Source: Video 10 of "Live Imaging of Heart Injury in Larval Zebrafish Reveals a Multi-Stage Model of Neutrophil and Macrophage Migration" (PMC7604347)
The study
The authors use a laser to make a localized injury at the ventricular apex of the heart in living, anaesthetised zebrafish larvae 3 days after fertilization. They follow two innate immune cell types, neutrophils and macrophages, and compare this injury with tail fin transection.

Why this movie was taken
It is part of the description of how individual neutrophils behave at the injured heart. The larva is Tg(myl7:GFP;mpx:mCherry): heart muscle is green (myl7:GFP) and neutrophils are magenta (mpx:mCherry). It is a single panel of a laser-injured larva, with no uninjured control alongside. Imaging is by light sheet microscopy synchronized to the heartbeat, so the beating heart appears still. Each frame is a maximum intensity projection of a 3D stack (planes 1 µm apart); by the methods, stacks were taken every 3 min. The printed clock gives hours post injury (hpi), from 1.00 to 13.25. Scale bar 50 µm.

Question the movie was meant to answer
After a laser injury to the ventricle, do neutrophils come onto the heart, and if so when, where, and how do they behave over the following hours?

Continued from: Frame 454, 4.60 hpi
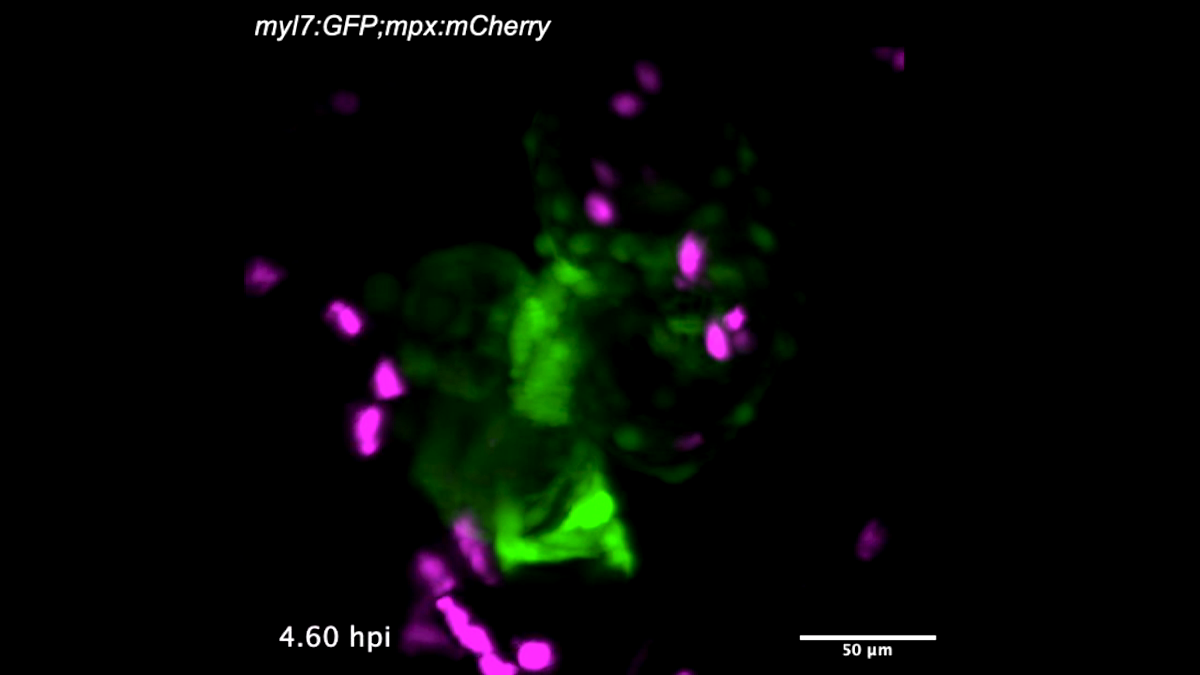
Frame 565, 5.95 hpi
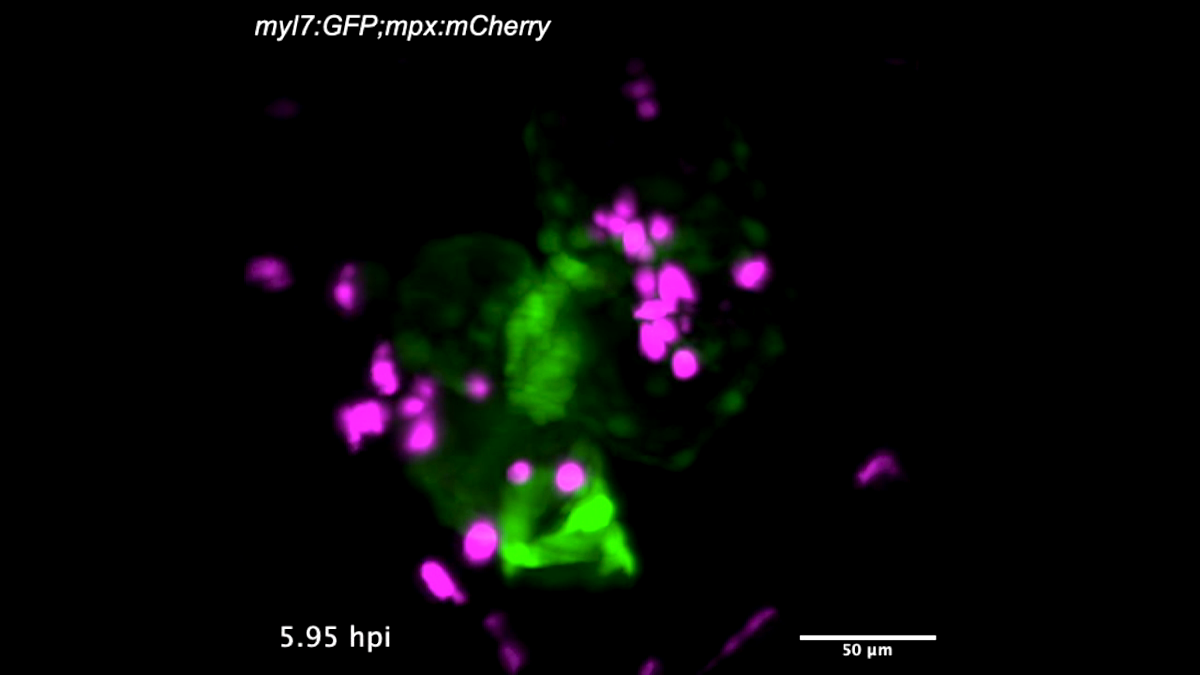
Neutrophils on the injured side of the ventricle shift from patrolling to being held. One mpx:mCherry-bright cell beside the apex keeps its place within a few micrometres from 4.60 to 5.95 hpi, except when neighbours merge with it at about 5.05–5.20 hpi. Others pass around it: a broken chain runs along the ventricular side toward the outflow end at 5.25 hpi, and a tight clump holds the apical side by 5.70 hpi. The group beyond the outflow end thins until about 5.25 hpi, so cells may be crawling along the pericardial wall toward the wound, though some could have left the imaged volume.

A second neutrophil then reaches the muscle. It separates from the clump between 5.75 and 5.80 hpi, moves about 10 µm onto the apical margin by 5.90 hpi and is still there at 5.95 hpi, so crawling from the clump explains its arrival better than blood flow. Two smaller, softer-edged spots beside it at 5.95 hpi are new, and the atrium fills with spots then too, so those may be passing. Five rounded spots over the ventricle at 5.05 hpi were likewise gone or displaced by 5.25 hpi.

From 5.30 hpi a rounded neutrophil also settles beside the outflow muscle and is there in every view afterward, so lingering is not confined to the lesion.

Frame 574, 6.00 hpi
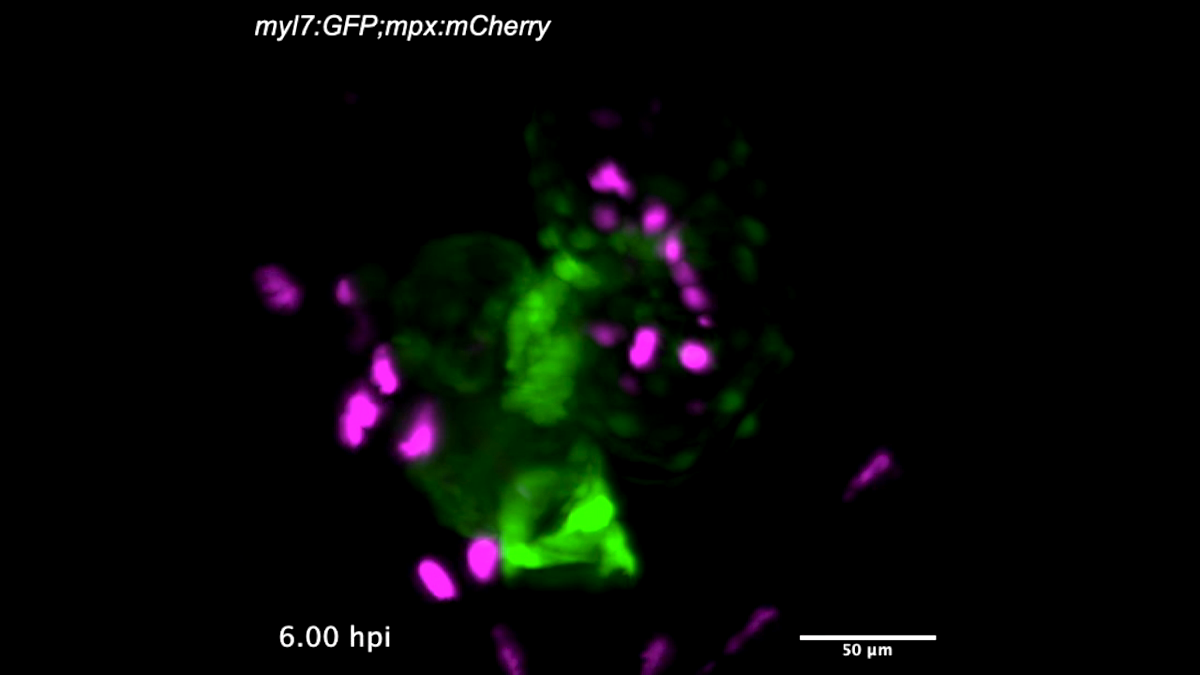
A neutrophil now looks settled at the injured ventricle's apical margin. Of the three spots overlapping that margin at 5.95 hpi, the innermost stays within a few micrometres and becomes a single, tapered mpx:mCherry-bright cell. Persistence plus a shape change fits a cell gripping the surface and crawling, although projection still can't prove contact with muscle. The two smaller spots have gone; they may have been passing cells or parts of this one.

The spots deeper over the ventricle and near its outflow end vanish in the same three minutes, and the dense atrial cluster becomes a spaced row, as expected of blood-borne cells.

Outside the heart, the other apical cells hold their places while changing shape, one of them about 2 µm from the muscle edge, and the cell beside the outflow muscle persists, shifting about 6 µm. Neutrophils there are also lingering, so retention isn't confined to the lesion.

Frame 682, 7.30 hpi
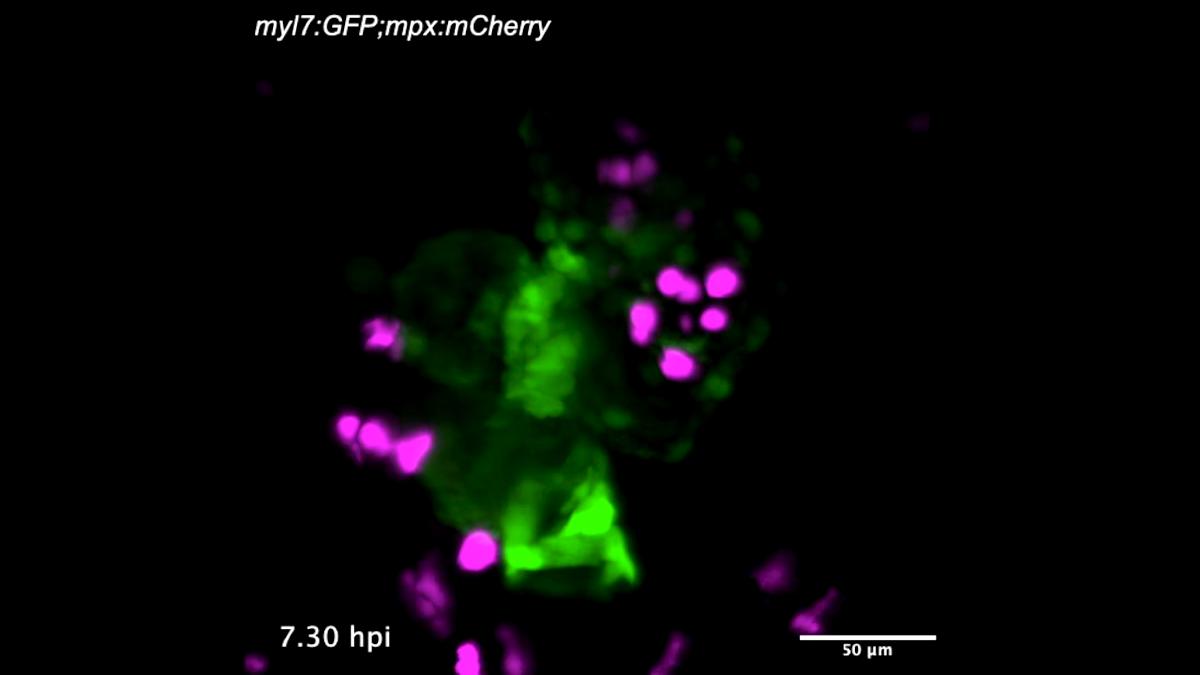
Two neutrophils have been retained at the injured apex for well over an hour, on either side of the lesion mark. The tapered cell that looked settled at 6.00 hpi recurs in every view to 7.30 hpi, mostly within a few micrometres while changing shape from tapered to bilobed to triangular. The second, toward the end away from the outflow, keeps its place to 6.90 hpi, then lies about 10 µm further along the margin from 7.00 hpi, with a ragged outline; several cells touch at 6.95 hpi, so a swap there cannot be excluded. Both suggest live cells gripping and probing the surface, probably held by wound signals or debris, though projection still can't show whether they sit on muscle or adjacent pericardial wall.

They persist while the atrium empties, from about a dozen spots to none by 6.85 hpi, before refilling by 7.30 hpi. That separates them from blood-borne cells. The single cells over the ventricle at 6.45, 6.65 and 6.85 hpi lie in different places and are gone by 7.10 hpi, so they were probably passing.

Retention hasn't become accumulation: only one or two neighbours regroup behind the held cells. A rounded neutrophil also stays beside the outflow muscle, so lingering isn't unique to the wound.

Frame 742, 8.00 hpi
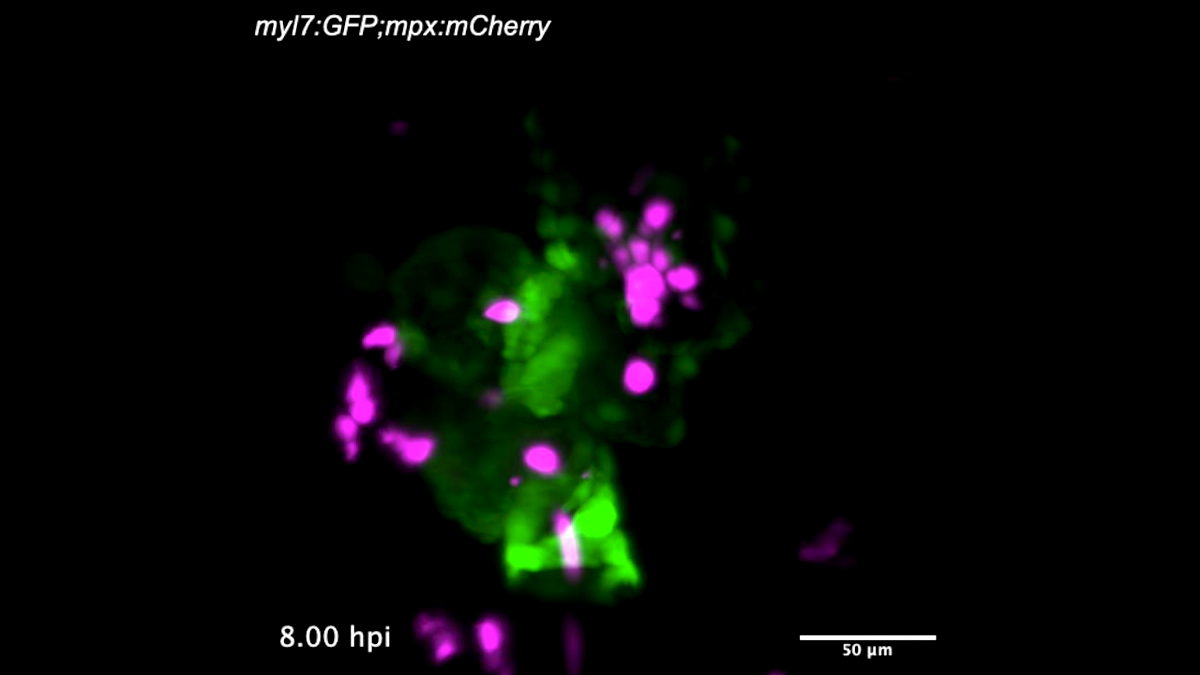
The neutrophil at the injured apex is still held there, now for about two hours, while the one beside the outflow muscle has left. The apical cell stays within a few micrometres in every view to 8.00 hpi, changing outline but not position, so wound signals, debris or adhesion probably keep it there. A second neutrophil, further along the same margin, also persists and reshapes in place. The few cells outside them only regroup, so retention still involves one or two neutrophils.

The outflow-side neutrophil holds until 7.50 hpi, shifts about 10 µm away by 7.75 hpi and is gone by 7.90 hpi, when an elongated, irregular cell lies roughly 15 µm further out. It probably resumed crawling, making its stay temporary.

Three cells over the ventricle at 7.40 hpi are gone by 7.50 hpi. The atrium empties by 7.75 hpi, then by 8.00 hpi signal spans atrium, ventricle and outflow, where it forms a streak along the exit path. That fits blood transit, not a wave of recruitment.

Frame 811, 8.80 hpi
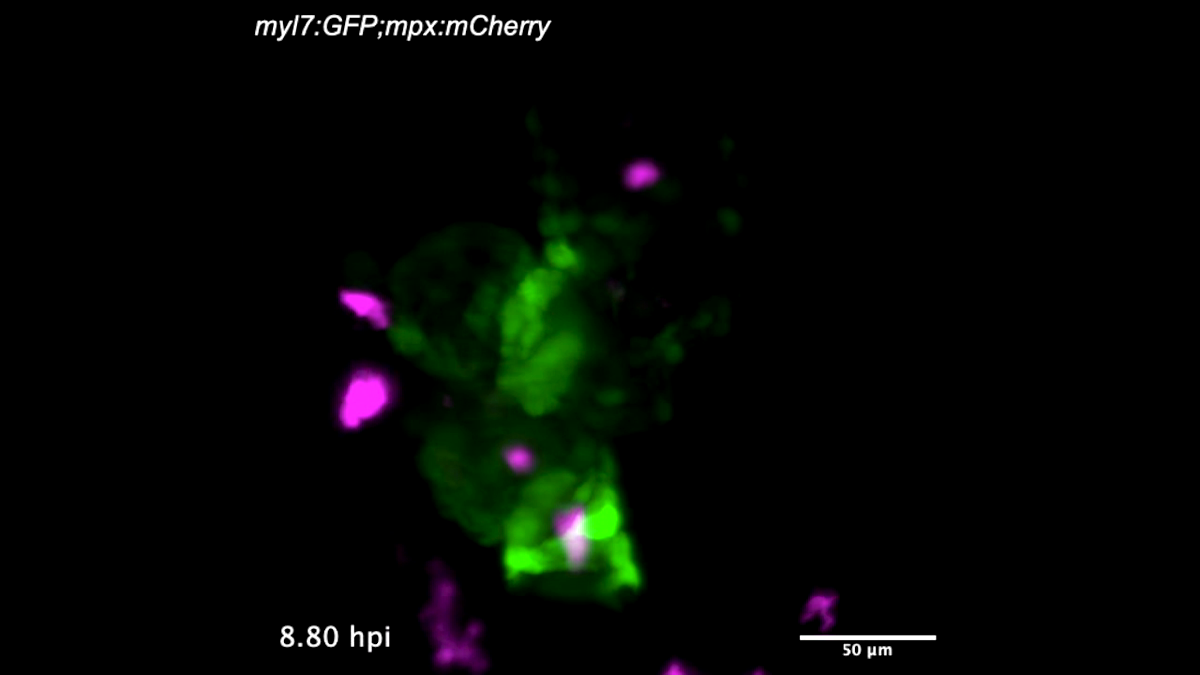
The neutrophil settled at the injured apex since about 5.8 hpi lets go after some two and a half hours and joins a small cluster. The tapered cell loosens at 8.15 hpi, touches two outer neighbours by 8.20 hpi and lies about 13 µm off its holding site by 8.25 hpi. The three draw together, and from 8.55 hpi they form one compact mass, roughly 230–330 µm² against 110–150 µm² for a single cell. That is a miniature swarm, and it forms just off the muscle rather than on it. In other wounds clustering neutrophils release leukotriene B4 that holds such groups together (PMC7372224); nothing here reports that signal.

The second held neutrophil, on the other side of the lesion mark, stays but begins to probe. Until 8.50 hpi it keeps its place, with a soft lobe toward the muscle. At 8.65 hpi its rounded body lies about 10 µm further out, joined to the margin by a thin strand, as when a crawling neutrophil drags an adhesive rear. It is back at 8.70 hpi and out again at 8.80 hpi with a tapered end pointing at the muscle, so one view of withdrawal does not mean departure.

The atrial, ventricular and outflow signals fade by 8.10 hpi, and an outflow streak recurs, as at 8.55 and 8.80 hpi, again fitting blood transit.

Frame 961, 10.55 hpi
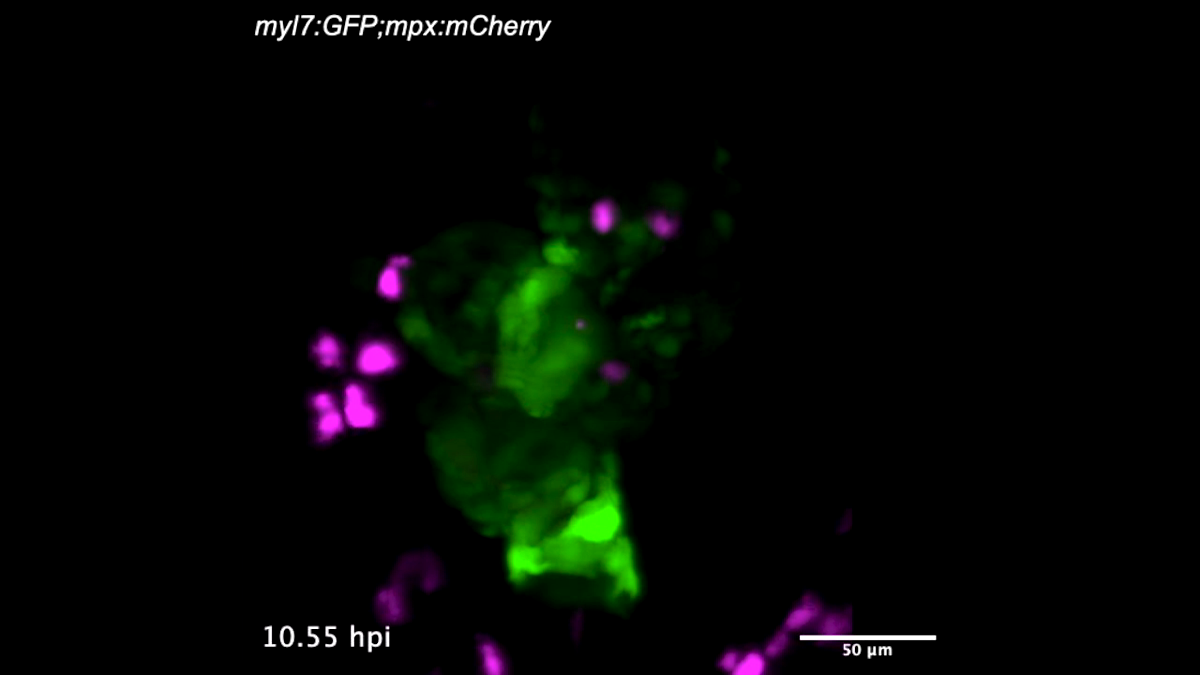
Neutrophils stay grouped on the injured side, but the long-held positions at the wound are given up. The probing apical cell is back at the margin by 8.85 hpi and holds to 9.25 hpi, then backs off and shuttles along the margin. The compact mass stays together until about 9.15 hpi and by 9.35–9.40 hpi has opened into a line of three mpx:mCherry-bright cells, so the swarm was made of living, motile neutrophils that separated again after roughly 40 minutes.

The group then keeps about four to six cells to 10.55 hpi. Seven appear at 9.65 hpi, but the three rounded ones over the margin are absent at 9.60 and gone at 9.70 hpi. They were probably carried past in blood or pericardial fluid, not a second wave of recruitment. From about 9.95 hpi one elongated cell lingers further along the ventricular margin, by 10.55 hpi roughly 17 µm from the earlier holding site. It is probably the cell that had been held, so leaving the wound can mean resuming a patrol rather than going away.

Cells over the ventricle still turn over: a bright one at 9.95 hpi and another about 24 µm deeper at 10.25 hpi look like a path inward, but none is there at 10.05 or 10.15 hpi, so they were probably separate passers-by.

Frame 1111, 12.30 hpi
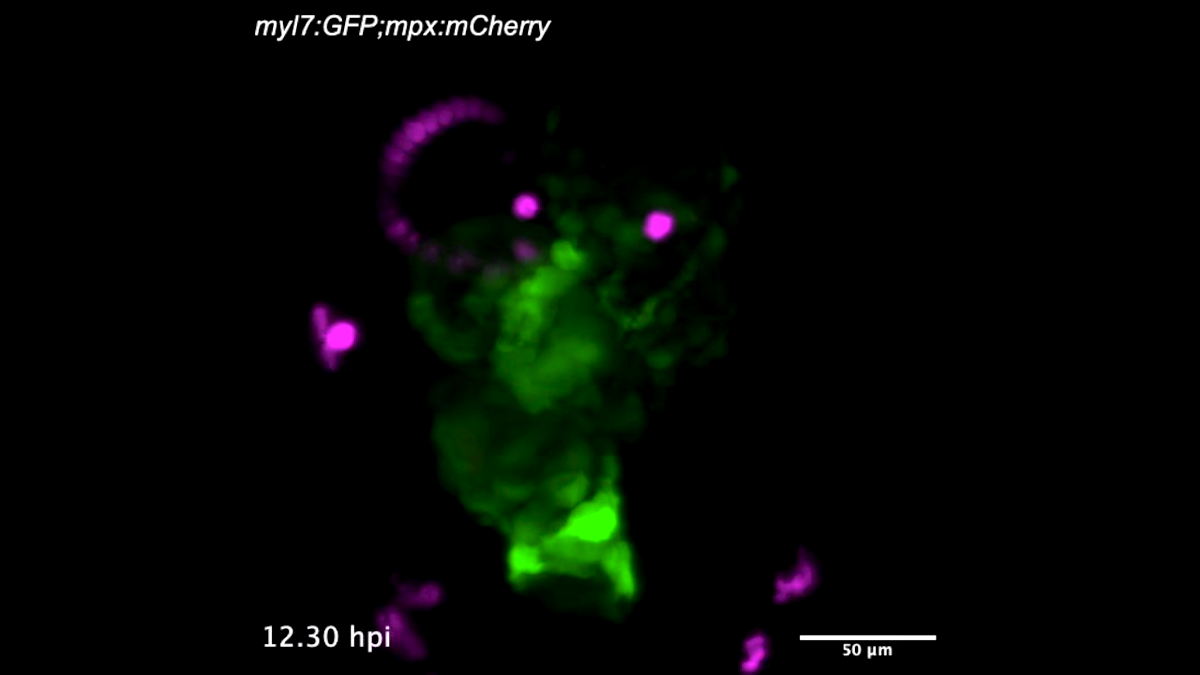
Neutrophils are now dispersing from the injured side, leaving the ventricular margin unoccupied. About five mpx:mCherry-bright cells there at 10.55 hpi dwindle to roughly two by 12.30 hpi, both off the muscle. The departures are by crawling. The cell lingering at the margin, repeatedly reshaping, stays until 11.75 hpi, stretches away at 11.80 hpi and joins a loose group away from the heart by 11.85 hpi. A rounded neutrophil nearly touching the ventricle at 11.70 hpi lies about 34 µm further toward the outflow end at 11.75 hpi, roughly 11 µm/min along the route earlier cells used, then can no longer be told apart. Weakening wound signals probably release such cells. In this injury model, other work describes recruited neutrophils returning to the pericardium rather than dying (PMC8601713).

From 12.05 hpi something different appears: a curved row of round spots, about 10 µm apart, beside the heart and largely outside visible muscle, in every view to 12.30 hpi. It is probably one or a few rounded neutrophils carried round a loop many times while each stack was taken. The loop's width changes from about 35 to 60 µm, which suits stirring of free pericardial fluid by the heartbeat better than a vessel. At least some cells seen over the heart may therefore be drifting around it rather than passing through its chambers.

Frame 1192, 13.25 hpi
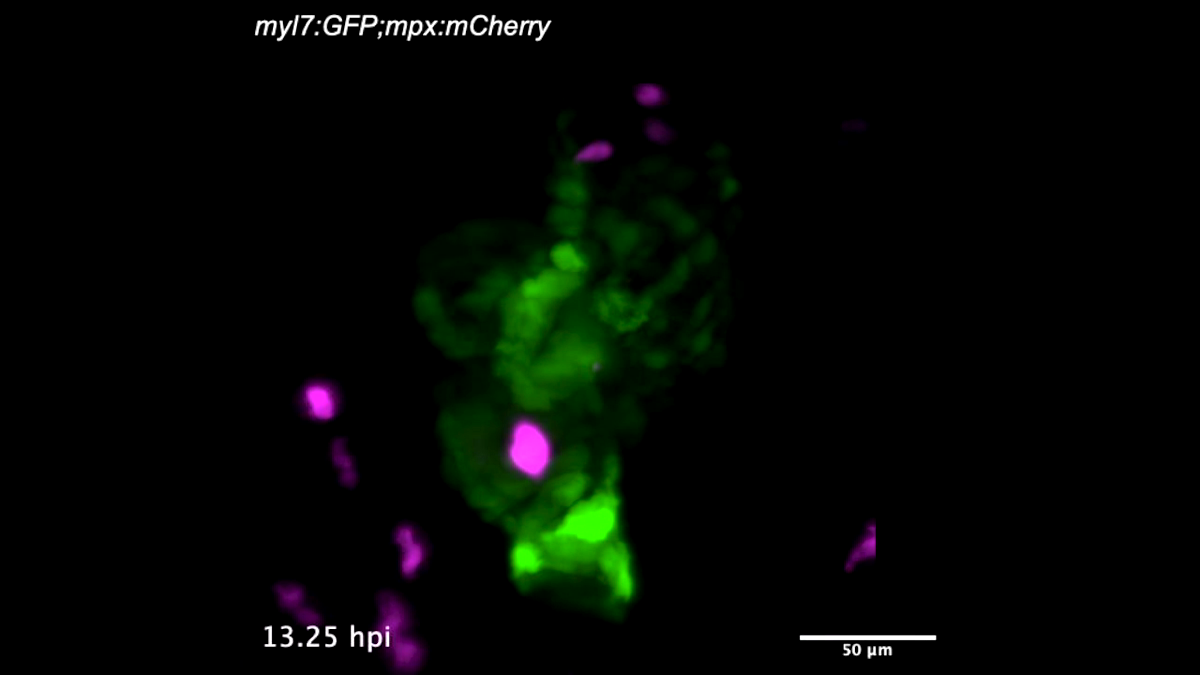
Neutrophils still patrol the injured side at the end, but none is held at the wound. A rounded mpx:mCherry-bright cell keeps beside the apex and comes within about 15 µm of the muscle by 12.95 hpi. At 13.05 hpi it has gone from there and a cell of the same size lies about 45 µm away along the ventricular side, toward the outflow end, then is absent at 13.10 hpi. That would need about 15 µm/min, fast but possible for a neutrophil, so it probably left by the route others used. Its dimmer neighbour stays about 40 µm from the muscle, and at 13.25 hpi a loose chain again links this side to the outflow-end group. Wound signals have probably weakened, though without an uninjured control this could be normal patrolling.

One neutrophil briefly lodges over the ventricle, staying within about 11 µm in the three views from 12.55 to 12.65 hpi and gone at 12.70 hpi. A larger, bright cell lies close to that spot at 13.25 hpi. Both are about 50 µm from the lesion mark, so neither marks return to the wound.

The curved row recurs at 12.35 and 12.45 hpi, with only fragments between, and is gone by 12.50 hpi. The cell or cells circling the pericardial cavity had probably been carried elsewhere or attached.

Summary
The larval heart's myl7:GFP-labelled muscle pumps blood from atrium to ventricle to outflow, while mpx:mCherry neutrophils crawl around it, probably along the pericardial wall. At 1.00 hpi about a dozen neutrophils surround the heart, one about 15 µm from the lesion. Labelled area beside the apex rises more than fourfold by 1.8 hpi, with about five cells clustered at 1.95 hpi, and by 2.75 hpi a broken chain links this side to the outflow-end group. Two neutrophils crawl over the ventricle for about 15–20 minutes each (1.45–1.75 and 2.90–3.15 hpi). Two others are then held on either side of the lesion mark: one from about 4.45 hpi, with a small shift at 7.00 hpi and brief withdrawals, to 9.25 hpi; the other from about 5.8 to 8.15 hpi. The second joins two neighbours in a compact cluster just off the muscle that lasts until about 9.15 hpi. About four to six cells patrol until 11 hpi, then fall to about two by 12.30 hpi. Spots over the chambers mostly turn over between views and are probably carried in blood or pericardial fluid, some captured repeatedly during a stack.

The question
The movie answers this partly. Neutrophils gather beside the injured apex by 1.2–1.95 hpi. A few reach the margin; two are held there for about two and a half and nearly five hours, while others patrol, visit, cluster briefly and leave. The margin is unoccupied by 12.30 hpi, and the departures that can be followed are by crawling. Small numbers fit other work on this injury, in which ventricular neutrophils peak near 6 hpi and have fully resolved by 48 hpi (PMC8601713). Recruitment by injury isn't proven here: there is no uninjured control, neutrophils were already nearby at 1.00 hpi, and earlier times are missing. Projection cannot confirm contact with muscle, and a neutrophil also stays beside the outflow muscle from about 5.3 to 7.8 hpi, so lingering is not unique to the lesion. The seven cells at 9.65 hpi are a one-view event, and spots over the chambers (4.60, 8.00 hpi) cannot be counted as wound neutrophils.

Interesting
1. Neutrophils may reach and leave the apex from outside the heart, along the ventricular side. One cell crawls from the outflow end toward the apex at 2.10–2.20 hpi and others seem to go the opposite way at 11.70–11.75 and 13.00–13.05 hpi; the earliest arrivals come from the other end. I am moderately sure of the path. Photoconverting outflow-end neutrophils and labelling the pericardial wall would test it.

2. Retention involves single cells at fixed places while neighbours come and go, so it may depend on a local target such as debris, or on a macrophage. I am fairly sure of the persistence, though a swap at about 5.1 or 7.0 hpi is possible for the longest-held cell, and unsure of the cause. Continuous 3D tracking with macrophage and dying-cell labels would help.

3. At 12.05–12.45 hpi one or a few rounded neutrophils appear to be swept round a loop beside the heart, mostly outside muscle. In another injured larva from the same study, filmed in real time at 24 hpi, a neutrophil is carried around the ventricle within seconds, so the beating heart may stir cells through pericardial fluid as another way to reach the wound. I am fairly sure they drift rather than crawl, less sure of the fluid space. Labelling the pericardial fluid and filming at high speed would settle it. The chamber spots cannot show injury mobilising neutrophils into blood: some are already there at 1.10 hpi and repeated capture inflates counts.

